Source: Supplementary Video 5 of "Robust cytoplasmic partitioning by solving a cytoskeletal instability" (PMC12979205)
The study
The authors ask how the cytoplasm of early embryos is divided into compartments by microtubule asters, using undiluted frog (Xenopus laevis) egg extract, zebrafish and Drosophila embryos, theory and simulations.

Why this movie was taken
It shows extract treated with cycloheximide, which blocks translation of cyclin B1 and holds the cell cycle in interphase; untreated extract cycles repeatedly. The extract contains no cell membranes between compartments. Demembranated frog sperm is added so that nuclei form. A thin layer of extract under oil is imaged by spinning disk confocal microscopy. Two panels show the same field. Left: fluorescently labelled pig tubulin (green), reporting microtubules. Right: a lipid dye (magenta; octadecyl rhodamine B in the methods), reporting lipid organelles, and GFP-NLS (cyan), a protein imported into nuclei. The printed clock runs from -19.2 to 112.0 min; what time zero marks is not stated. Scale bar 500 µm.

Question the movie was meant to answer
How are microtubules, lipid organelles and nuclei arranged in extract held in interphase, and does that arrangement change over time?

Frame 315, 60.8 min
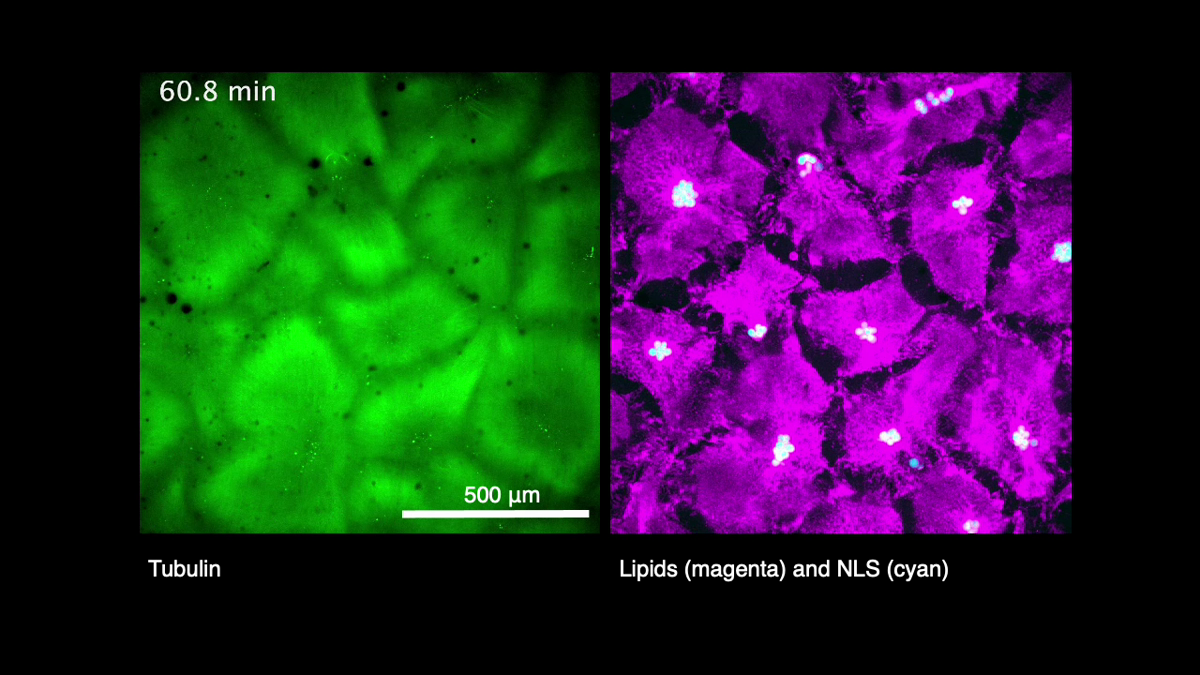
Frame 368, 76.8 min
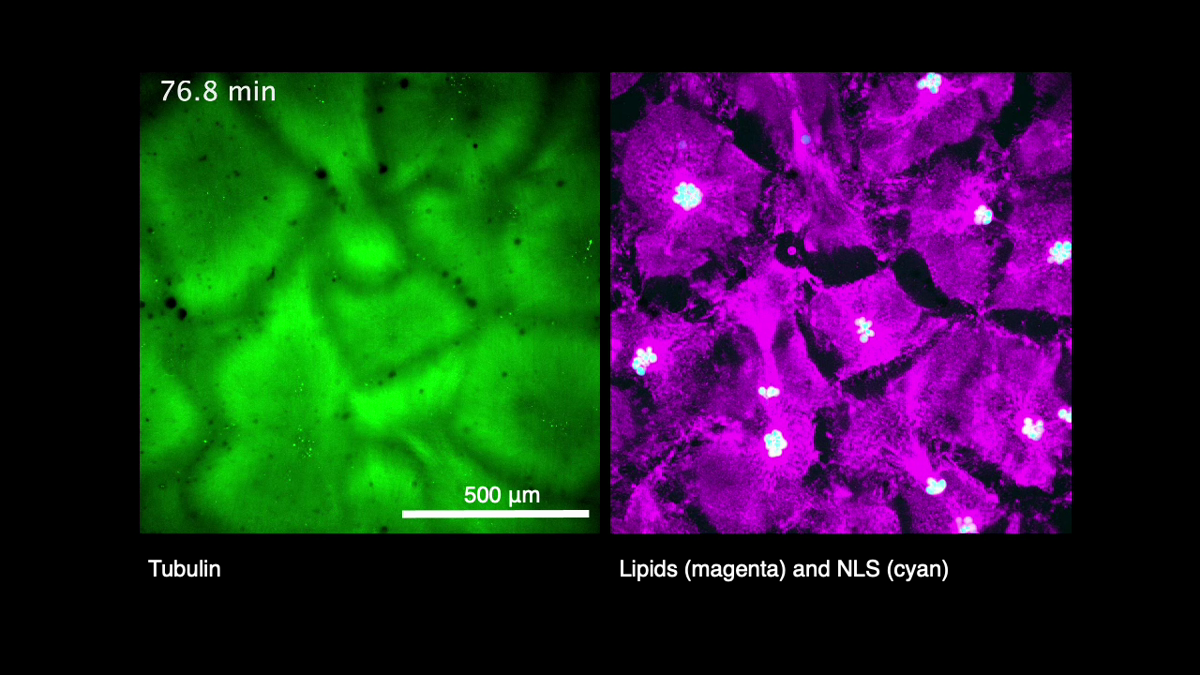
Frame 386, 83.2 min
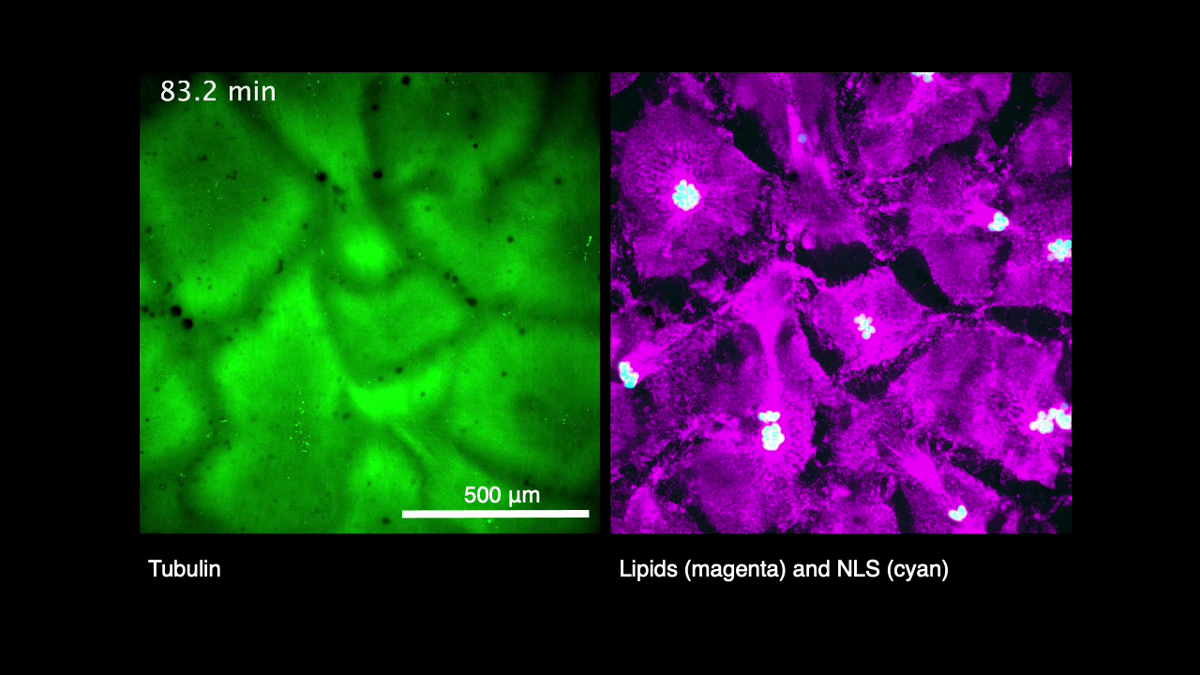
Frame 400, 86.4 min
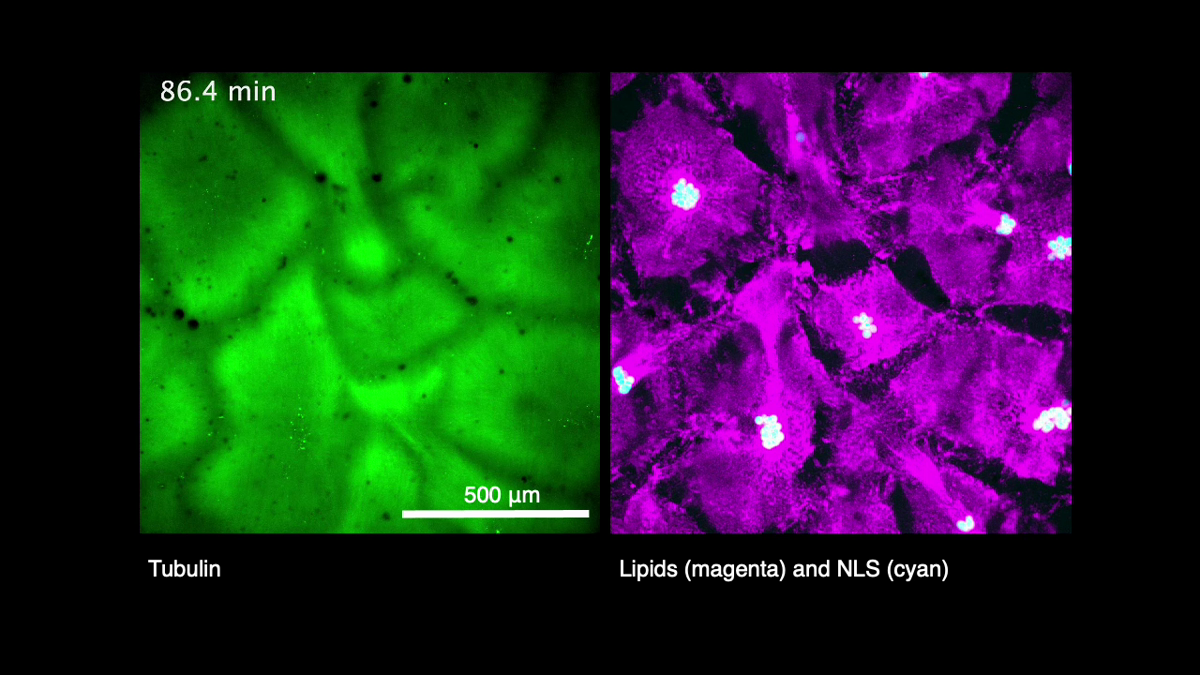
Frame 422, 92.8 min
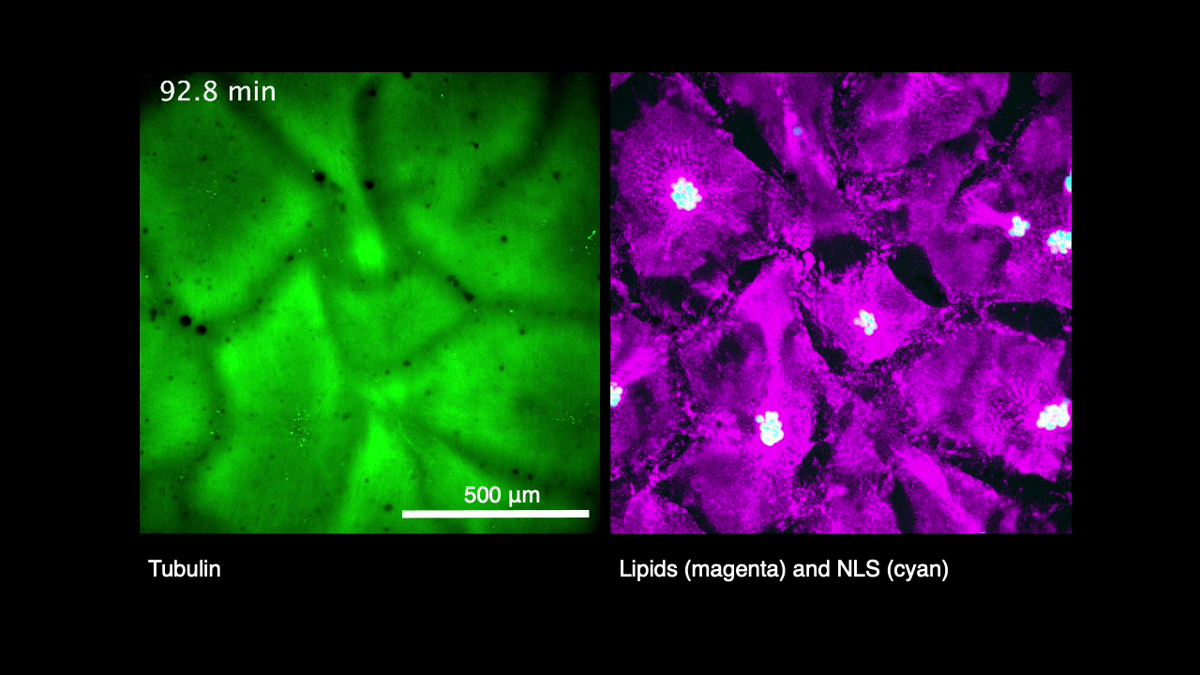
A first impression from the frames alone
Late long-range cluster movements mostly point away from the field centre. Seen: before about 50 min nuclear movements go in mixed directions toward local partners. From about 57 min most long travels increase distance from the middle of the imaged field. The upper central cluster and top row go out through the top, the far-left cluster exits left, the lower-right cluster exits through the lower edge, the upper-right cluster goes to the right edge, and the left-of-centre cluster moves down and away. The central cluster stays nearly in place until late. The notes explain each move as pulling by a local partner, but not why the directions share this bias. Inference: unseen larger asters outside the field may win. The extract layer may have a thickness gradient or be contracting at large scale. Repeated illumination may also weaken microtubules or motors inside the field, so unexposed cytoplasm pulls harder. The last option would affect how coarsening is read. Few clusters are involved, so chance is possible.

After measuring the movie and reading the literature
Late outward nuclear travel is probably chance
In one movie of frog egg extract held in interphase, all five of the longest late journeys of nuclear clusters end farther from the middle of the picture, but five journeys are too few, and the picture too limited by its edges, to show more than ordinary merging of neighbouring compartments.

First, what is missing: the claim needs late, matched replicates, a wider field and an unexposed region. None is available, so the cause of any bias is untested. All counts below come from one field.

Extract held in interphase cannot reset its microtubule asters by mitosis, so asters invade one another, compartments fuse, and nuclei are gathered at the new centres. The authors report this, attribute the gathering to dynein, and show stills of this experiment. The question was whether late gathering also points away from the middle of the image.

The named moves are there. After about 57 min five clusters travel 179-337 µm at 7-16 µm/min, and 5 of 5 end farther from the centre; a sixth slips out through the top. Before 48 min, 9 of 21 are outward.

The bias is weak. Long steps in random directions usually increase distance from a nearby point: three of five is expected, and five of five has P=0.09. Automatic tracks over 80 µm give 7 of 8, the exception being the central cluster, and one of the seven is a merge artefact. Including that cluster and two that enter from the right and move inward, it is 6 of 9 (P=0.44), though the entrants' visible paths are short. Two of six outward moves end on partners inside the field. That the other four went to partners just outside is inference. A rough simulation of neighbour merging gives 59% outward on average, at least 80% in 15% of small-sample windows, but 100% in only 3%.

Several results lean the other way. Mean radial change exceeds its null (P 0.02-0.04), the bias survives moving the reference point, and shorter moves in another arrested extract are borderline (22 of 32, P=0.056; long moves 6 of 11, null 5.9).

Global causes fare poorly. Late lipid texture expands slightly, at most 0.06% per min, far too slowly to carry the clusters; specks drift slightly inward. Late tubulin loss is greatest in the centre, as light damage would give, but the centre is steady until about 58 min and dims as a dark junction between asters forms there. That does not exclude damage. The wide-field movie shows one-sided drift, not radial movement.

My conclusion: the individual moves are confirmed; a field-centred bias is not established. Local coarsening, edge truncation and chance are enough. A stitched wider field with an unexposed region would settle what remains.

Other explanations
1. Larger asters outside because of uneven sperm density or layer thickness (about 10%). The paper says local sperm density varies. A special case of local coarsening; untestable in this field.
2. Light damage weakening asters inside the field (about 5%). Untested: no dose series or unexposed region. For: tubulin relative to 19 min falls most in the centre by 112 min (0.891, then 0.928 in the next ring; 1.051, 0.995, 0.982 farther out). Against: the centre is flat until 57.6 min (1.006) and falls as a dark multi-aster junction forms there; before 48 min there is no bias although imaging was already running; the central cluster stays. Display scaling is unknown.
3. Bulk flow or contraction away from the centre (about 3%). For: lipid texture changes from radial -0.10 to -0.18 µm/min before 58 min to +0.16 after 77 min, divergence +0.0004 to +0.0006 per min; Video 4 shows that layers can drift. Against: that is far below cluster speeds of 7-16 µm/min; dark specks, assumed passive, move slightly inward at 77-112 min (-0.30 ± 0.11 µm/min, n=54) and not outward at 48-77 min (-0.13 ± 0.11, n=50). Imposed 2% and 6% dilations are recovered. Tubulin PIV is inward throughout (-0.28 to -0.48), early and late alike, possibly from vignetting, and not relied on.
4. Stage drift (under 1%): moves go in different directions; speck mean drift is at most about 0.3 µm/min.

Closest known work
PMC12979205 (source, opened): same experiment; relocation of nuclei follows local invasion, by dynein; direction relative to the field is not discussed.
PMC7759381 (nearest other paper opened, keyword passages): asters in frog extract move apart together with organelles and F-actin; movement is judged against nearest neighbours, and organising centres that enter or leave the image are recorded. Differs: separation, not fusion.
PMC4764591 (not opened, abstract only): dynein-driven bulk contraction of microtubule networks in Xenopus oocyte extract.
Left as new: nothing established; only an unproven direction bias in one field.

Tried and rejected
Large-scale expansion, by speck tracking and lipid PIV with a synthetic-dilation control: too small to carry the clusters. Moving the reference point within 200 µm of the centre: mean 5.7 of 6 outward, all six for 72% of points; the bias survives and is not tied exactly to the image centre. Seam search: no clear central seam; the largest row peaks are most likely the scale bar and clock. Video 4's strong 'outward' result: one-sided drift. Literature search on illumination and extract asters: nothing specific. The 7 of 7 of a check: corrected to 7 of 8 from a check.

